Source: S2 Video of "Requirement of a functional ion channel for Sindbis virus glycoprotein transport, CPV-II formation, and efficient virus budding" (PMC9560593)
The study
The authors delete the small viral membrane protein 6K from Sindbis virus, or replace it with ion channels from other viruses, and examine virus assembly and release and the transport of the viral envelope glycoproteins in cultured cells.

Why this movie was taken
It follows the envelope glycoprotein E2 in live cells without virus replication, nonstructural proteins or capsid. BHK-15 (baby hamster kidney) cells were co-transfected with YFP-membrane, a plasma membrane marker (green), and E3-mCherry-E2-E1, an envelope glycoprotein construct lacking 6K, in which mCherry marks E2 (red). A companion movie shows the construct with 6K/TF. Live confocal imaging with a 60X oil objective; the related still images were collected 12 h after transfection. Single panel, both colours merged. 154 frames; the printed clock runs from 0:00:00.123 to 0:04:57.699, so about 1.9 s per frame over about 5 min. Scale bar 10 µm.

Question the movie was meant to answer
Where is E2 in the cell, relative to the membrane marker, when 6K is absent, and how does the E2 signal behave over time?

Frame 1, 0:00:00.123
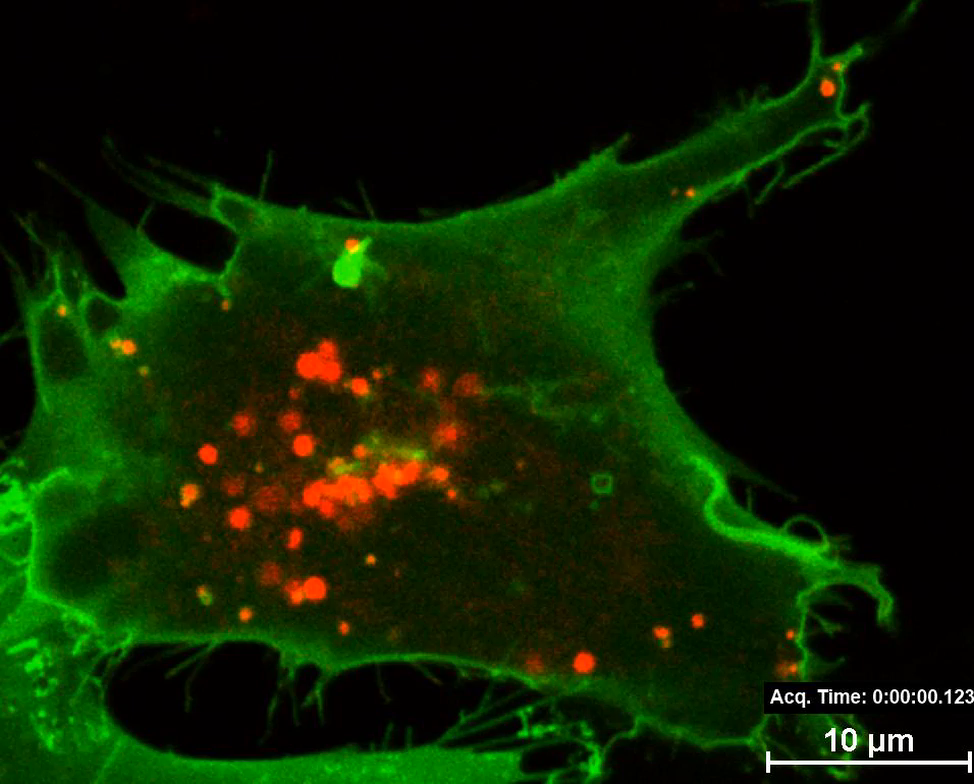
Sindbis virus makes its envelope proteins as one polyprotein threaded into the ER, where signal peptidase normally cuts on both sides of 6K to free E2's precursor (E3-E2) and E1. From other work, these pair in the ER, pass through the Golgi, are cut by furin late in the pathway, and reach the plasma membrane, where virus buds. 6K is a small membrane protein with ion channel activity. Here this BHK cell makes the glycoproteins without 6K, capsid or replication, so the movie tests how the host secretory pathway alone handles E2.

At the start, E2 is held mostly inside the cell, in round bodies about 0.5 to 1.5 µm across, many packed into a central cluster. That cluster abuts a patch of internal YFP-membrane, probably Golgi or recycling endosomes, since lipid-anchored markers often pass through both. YFP-membrane outlines the cell edge, ruffles and filopodia, but E2 forms no matching continuous line there. A few E2 bodies do lie near the edge and in the long process, and some smaller ones overlap the marker, so some reach the periphery. The bodies could be swollen Golgi-derived carriers, endosomes or lysosomes, as mCherry survives acid; one frame cannot separate these or show whether they move.

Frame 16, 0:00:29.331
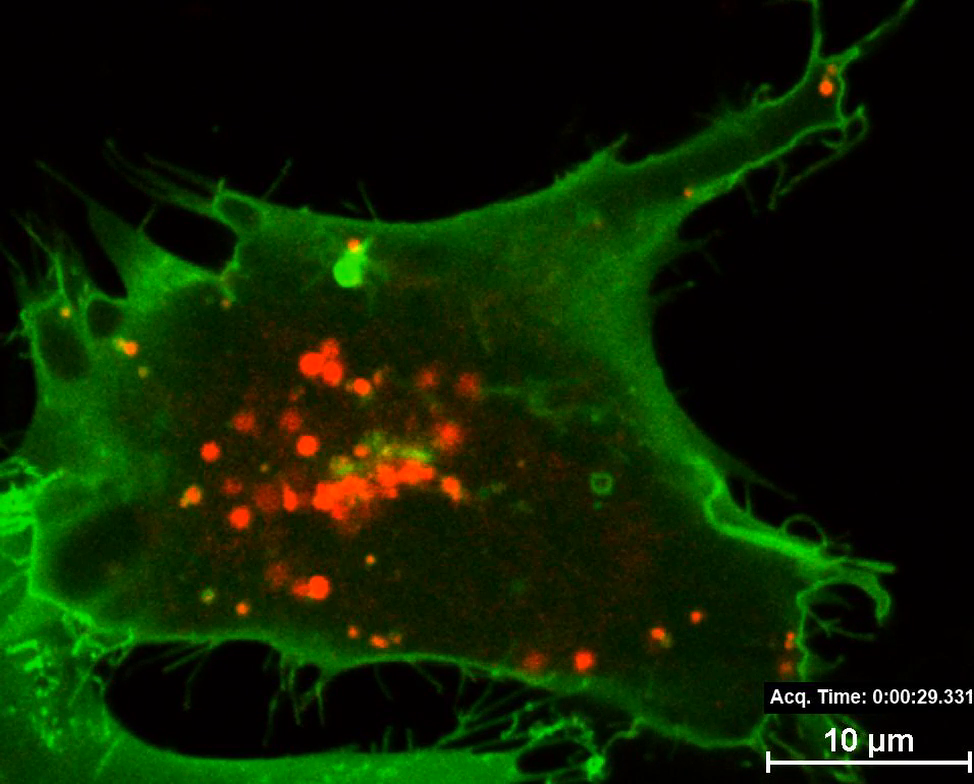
Host transport is still working on some of the E2 compartments, while most of the large ones stay parked. Over these 29 s one E2 body just outside the central cluster stretches, narrow end toward the cluster, then rounds up beside it after about 1.5 µm of travel in 10 s and stays. Stretch, run and pause suggest motor pulling along a microtubule, perhaps by dynein since it goes inward.

Other traffic runs outward. A small E2 body appears beside a large one at about 10 s, reaches another near the cell margin by 20 s, and the two separate again, one continuing along the edge. It may have budded from the large body or entered the focal plane; the contact does not prove fusion.

Reaching the margin is not delivery: E2 builds no line along the YFP-membrane edge. So a general motor failure seems unlikely to explain the retention. Slow exit, missing fusion or diversion to endolysosomes all remain possible.

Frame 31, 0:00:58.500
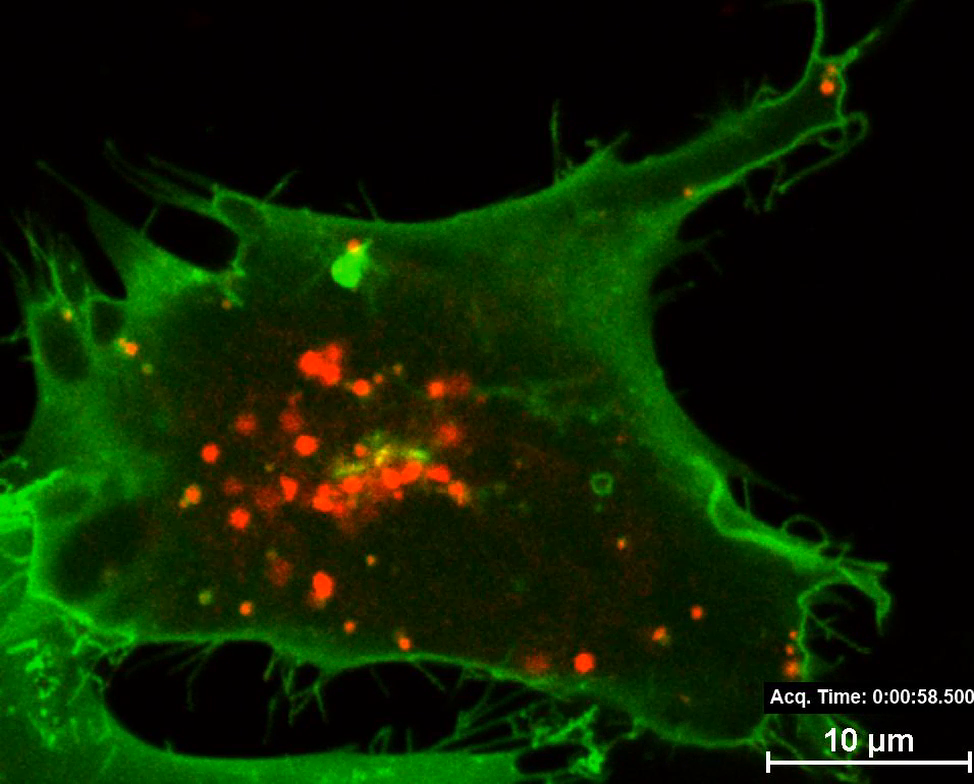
The large E2 compartments behave as separate, tethered organelles that jostle and pair but mostly go nowhere. Outside the cluster, two faint bodies about 2 µm apart become, within 6 s, a sharp body and a faint one about 1 µm apart, and stay so for over 20 s; the sharpening suggests that one also moved in depth. Inside the cluster, the packed mass resolves by the end into distinct round bodies. That fits adhering or tethered vesicles better than one swollen cisterna, though a focus shift could contribute.

E2 also overlaps the internal YFP-membrane patch more at the end, perhaps because bodies slid over it; this need not mean cargo transfer.

The small body running along the margin stops by about 35 s and remains a discrete spot, so it shows no sign of fusing with the membrane. A ring-shaped YFP-membrane vacuole stays free of detectable E2, so E2 does not enter every internal compartment the marker labels.

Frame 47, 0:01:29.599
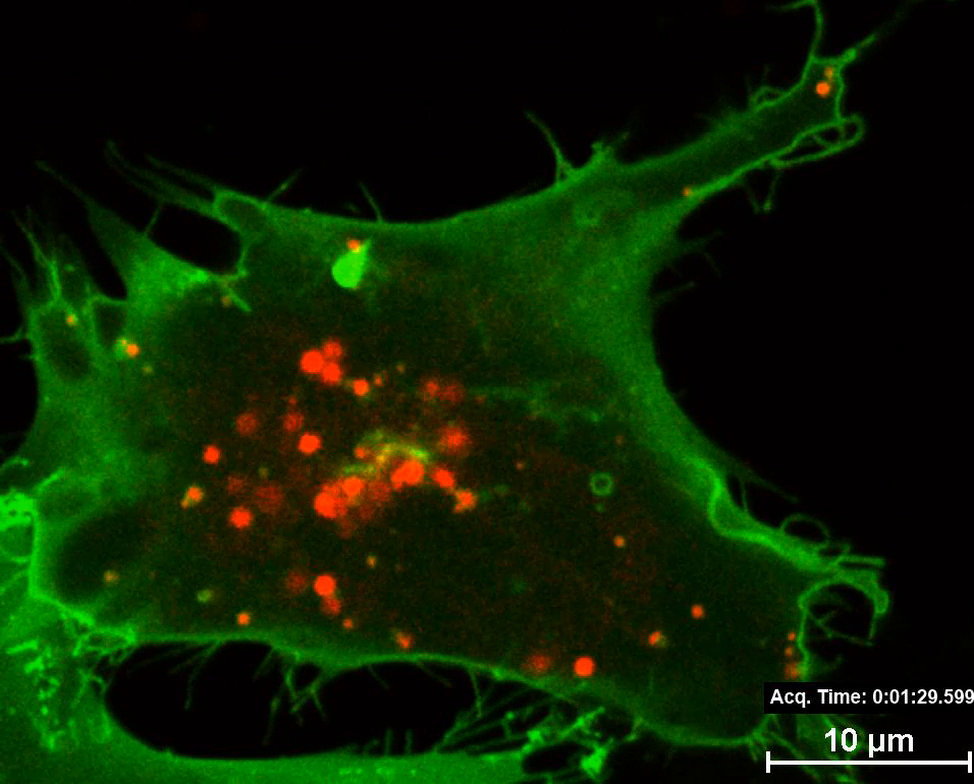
The E2 body that drew up beside the cluster in the first seconds now makes contact with it. It has been parked about 1 µm off the cluster for more than a minute, turning and changing shape. Between about 1:20 and 1:24 it draws into a thin streak that touches the cluster's end, and by 1:29 the two can no longer be told apart. A long stall and sudden stretch suggest a tether giving way to motor pull, probably dynein on a microtubule. The cluster's end body could have absorbed it, or the two may simply overlap; fusion would suit late endosomes or lysosomes, but would not identify them.

Most other bodies stay separate despite contact. The clump above the cluster resolves into three round bodies, and a lobed body below becomes a touching pair. The body that had sharpened earlier dims again between about 1:14 and 1:24, supporting movement in depth.

E2 still forms no continuous line with YFP-membrane at the edge, so this visible inward movement does nothing to relieve the internal retention.

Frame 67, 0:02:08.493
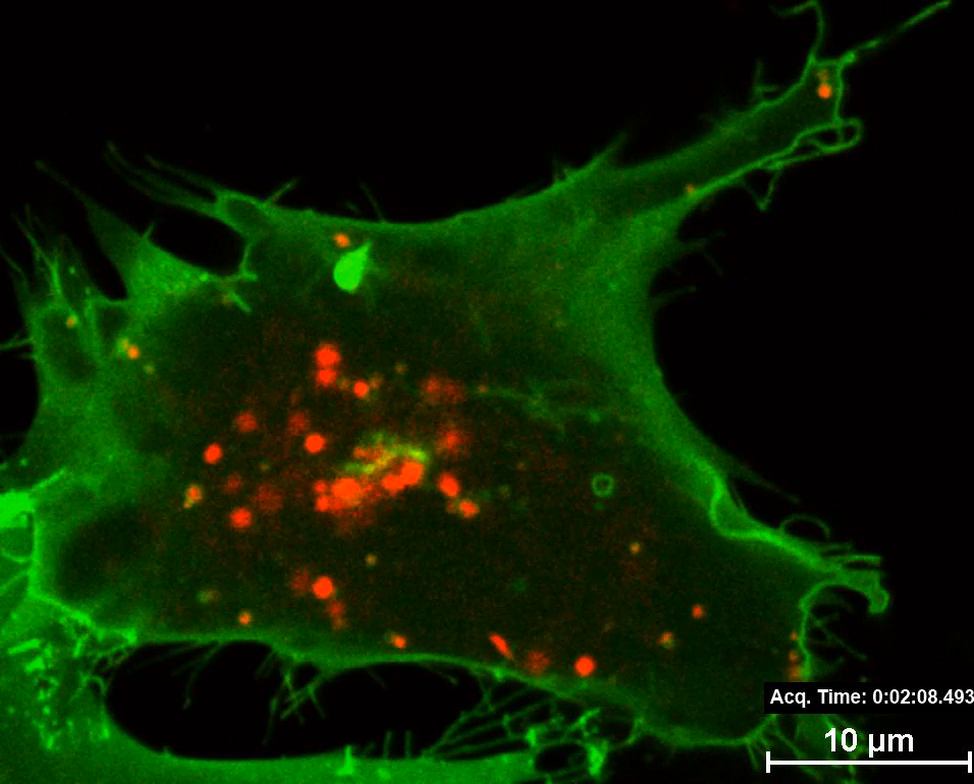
The E2 cluster can also send cargo outward: soon after the streak arrives, an elongated body leaves from the same spot. From about 1:31 the merged end stretches downward, and by 1:35 it has divided into a small round body that stays and an elongated one that pulls clear. The arriving body may have slid past the cluster's end and kept going, or the two may have fused and divided, so simple absorption no longer fits.

The traveller, about 1.1 µm long, almost stops from 1:41 to 1:45 once it is clear of the cluster, then speeds up to 0.2 to 0.5 µm/s and reaches about 0.7 µm/s by 2:08, covering some 9 µm along a nearly straight path. It stays stretched along that path, suggesting pull along a microtubule, probably by kinesin.

It is still moving, about 2 µm short of a faint E2 body at the margin, and E2 forms no line with YFP-membrane there. Motor transport is therefore available, though such a departure is rare. This could be a secretory carrier or a lysosome.

In the three-body clump, the smallest body slides past its neighbour and fades by about 2:04, so the clump now shows as a pair; movement in depth fits better than fusion.

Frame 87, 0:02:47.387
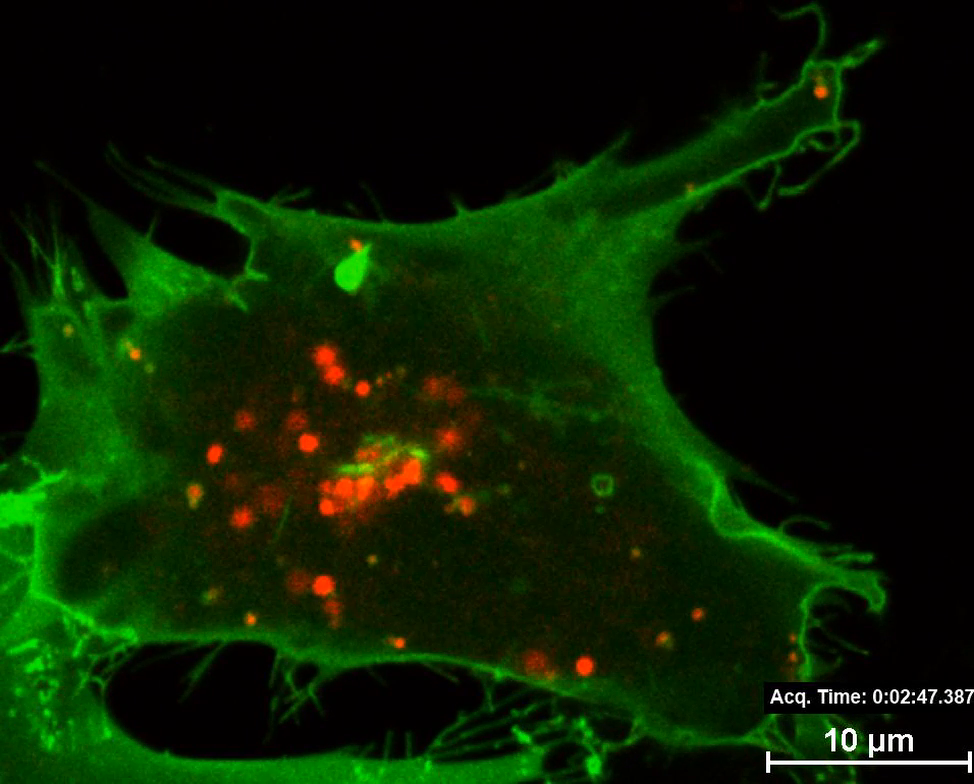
The outward-bound E2 body reaches the cell margin, then is lost from view. It runs about 2 µm further within 6 s, peaking near 0.8 µm/s, passes just beneath the faint body and settles against the YFP-membrane edge, creeping along it for some 25 s while it shrinks. Having dimmed only slowly until about 2:43, it fades nearly to background over the next 4 to 6 s. Neither E2 neighbour brightens as it goes, so merging with one of them is unlikely. Fusion with the plasma membrane would fit a quick loss at the edge, but no E2 is seen spreading along the YFP-membrane, and leaving the focal plane would look the same. Arrival is clear; delivery remains unproven.

The cluster stays parked, its left part now resolving into touching round bodies. YFP-membrane separates from them into a clearer strand alongside, supporting the view that the earlier overlap was partly sliding or stacking rather than cargo transfer.

From about 2:22 a thin YFP-membrane line emerges outside the cluster, faint at first and nearly 3 µm long by 2:41, without detectable E2. It may be a recycling tubule or a surface fold.

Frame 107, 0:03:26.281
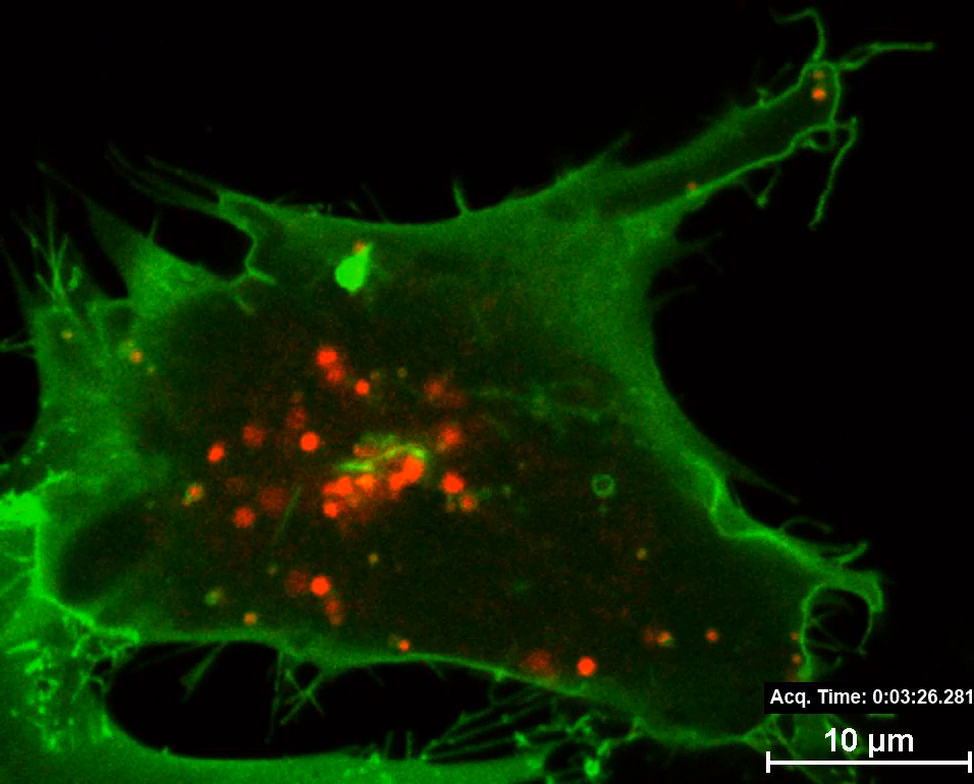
The E2 compartments stay mainly parked. The faint and bright bodies around the cluster shift by only a few tenths of a micrometre or less, which fits tethered organelles in a slowly creeping cytoplasm. One exception is a small E2 body near the lower cell margin, which holds until about 3:12, then covers roughly 1.3 µm by 3:26. Such a brief shift suggests release from a tether or short motor engagement, with no sign of bulk export.

The plasma membrane remains active with hardly any E2. At the tip of the long process, a filopodium comes to measure about 4 to 5 µm by 3:20. Some 2.5 µm of that appears within about 6 s, so swinging into focus is more likely than growth alone. Two E2 bodies sit just behind it, yet its length carries at most a trace of E2, so arrival near active membrane does not amount to surface delivery.

YFP-membrane now arches more clearly along the central E2 cluster, staying adjacent but largely distinct. The thin YFP line lengthens from nearly 3 to nearly 4 µm, its upper end moving toward the cluster, still without detectable E2. It is thus a lasting, changing structure, which begins to favour a tubule.

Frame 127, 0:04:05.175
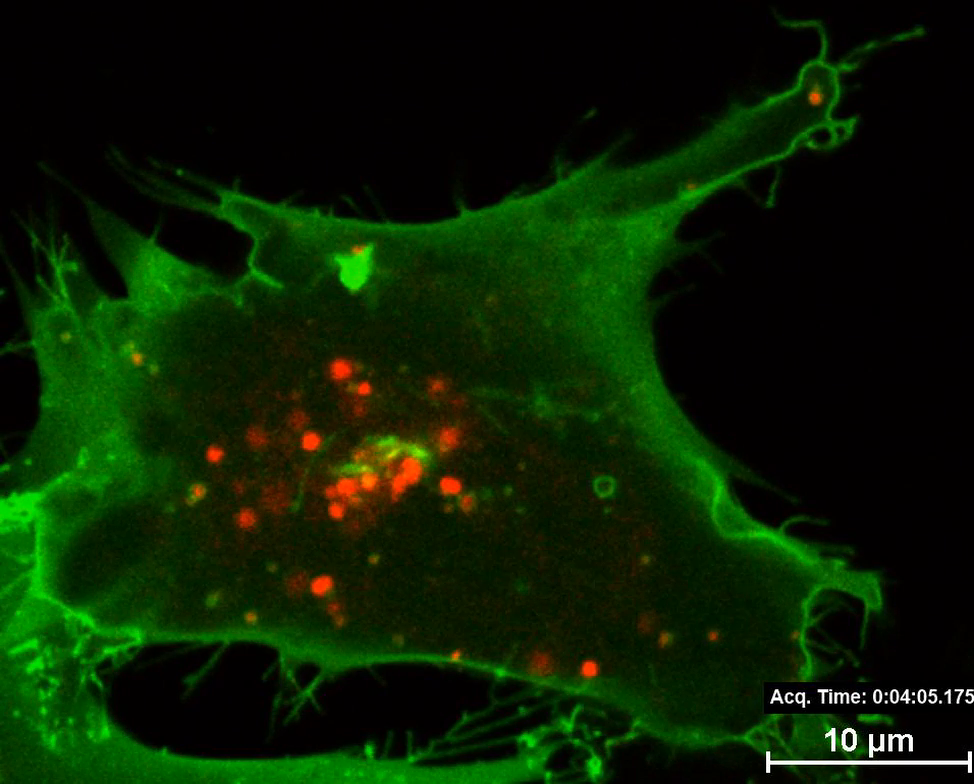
A small E2 body that has sat at the lower margin since about 0:35 starts to move again, after about three minutes. From about 3:43 it leaves the faint double-marked body beside it and covers some 2.3 µm along the cell edge by 4:05, staying discrete and not merging into the membrane. Such a long pause and restart suggests renewed motor engagement or release from a tether. Above the cluster, one body of the touching pair fades from view by about 3:50, and the other shifts about 0.7 µm toward its smaller neighbour without joining it.

The thin YFP-membrane line is about 5 µm long by 3:49, then slides lengthwise. Its front passes between the cluster and a large E2 body, and its rear end, now a bright knob, follows at about 0.3 µm/s from 3:57. It bends into a curve as it goes. Travel along its own length suggests a tubular carrier drawn along a microtubule, not a surface fold; it still shows no detectable E2.

At the tip of the long process, the long filopodium persists, while another on the opposite side retracts or folds into a short loop by about 3:59. Of the two E2 bodies behind them, one dims from view, by merging with its neighbour or leaving focus.

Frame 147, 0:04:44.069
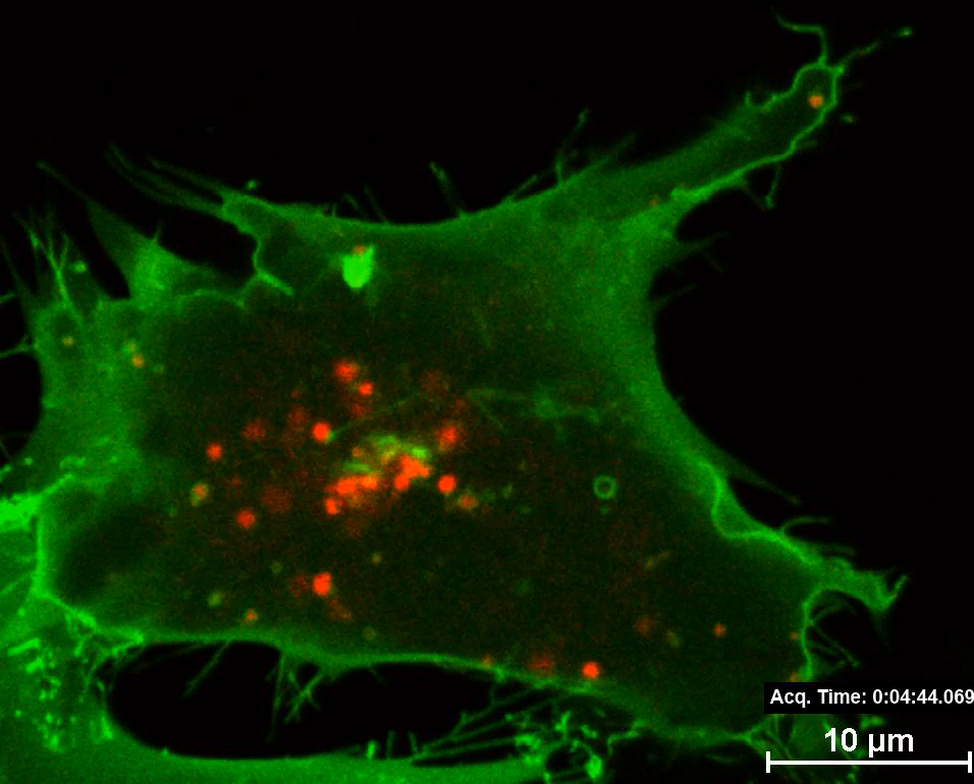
The YFP-membrane tubule slides along one of the large E2 compartments and its trailing end stops there, yet the two markers do not mix. The tubule keeps a length of about 5 µm as it travels over the top of the cluster. Its middle already lies against the E2 body by about 4:09, and its bright rear end catches up and meets the body at about 4:26 to 4:30. It still lies there at 4:44, with the front reaching toward the YFP-membrane strands beyond. Steady length and lengthwise travel suggest motor pull on a microtubule.

The E2 body creeps about 0.7 µm the same way, starting at about 4:11 when the tubule lies alongside. The tubule may be tethered to it and tugging, or both may follow the same microtubule. The tubule carries no detectable E2, so contact does not show E2 sorting into a recycling route.

The small E2 body at the lower margin runs another 1.4 µm by 4:11, then halts for over 30 s, dimmer but discrete. Cluster bodies shuffle without dispersing, so E2 remains mostly inside.

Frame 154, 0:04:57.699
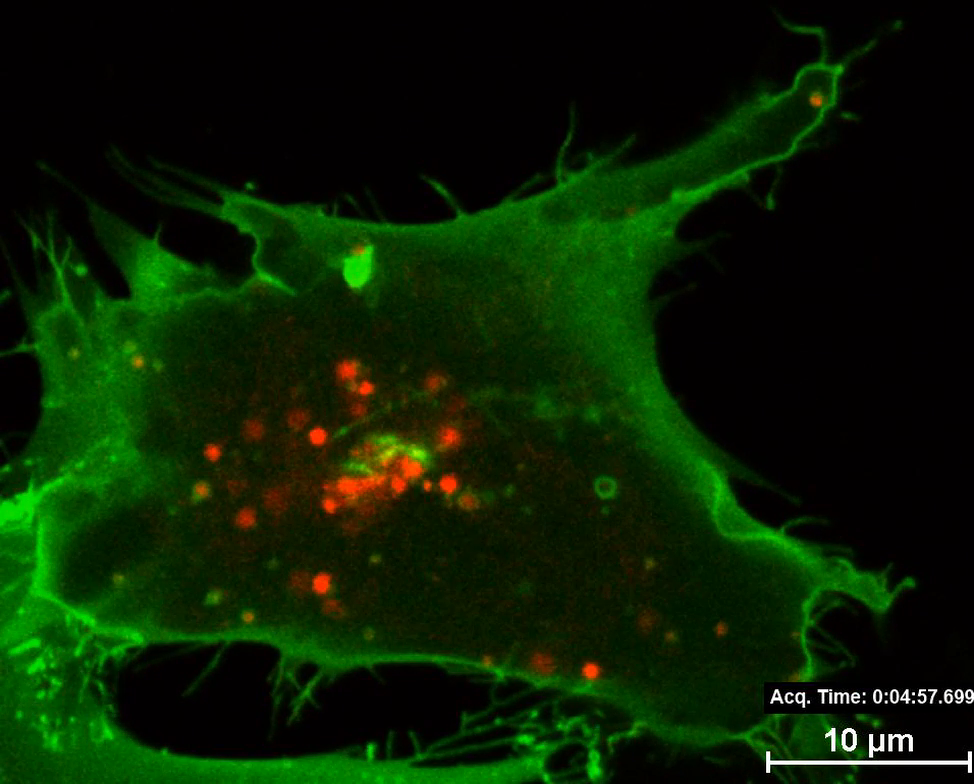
The E2 compartment and the YFP-membrane tubule part without exchanging detectable marker. From about 4:50 the E2 body slips back some 0.3 µm while the tubule's rear end moves on, and by the last frame a gap of several tenths of a micrometre is visible. A reversible contact, through a weak tether or a shared microtubule, fits better than fusion or a stable attachment, though slight movement in depth could also open the gap.

A small E2 spot appears in the last frame just off the central cluster. The cluster's pointed tip on that side has gone in the same frame, so the spot probably pinched off or moved away from it; one frame cannot show whether it stays separate.

Across nearly 5 minutes, E2 in this cell stays mainly in discrete perinuclear bodies, and its signal along the YFP-membrane edge remains a faint trace beside that in the bodies. In the companion cell that also makes 6K/TF, E2 covers the edge and filopodia throughout. Because some bodies here make long runs, the block probably lies in cargo sorting, release or fusion, or in diversion to endolysosomes, rather than in motors. Organelle markers and more cells are needed to place it.

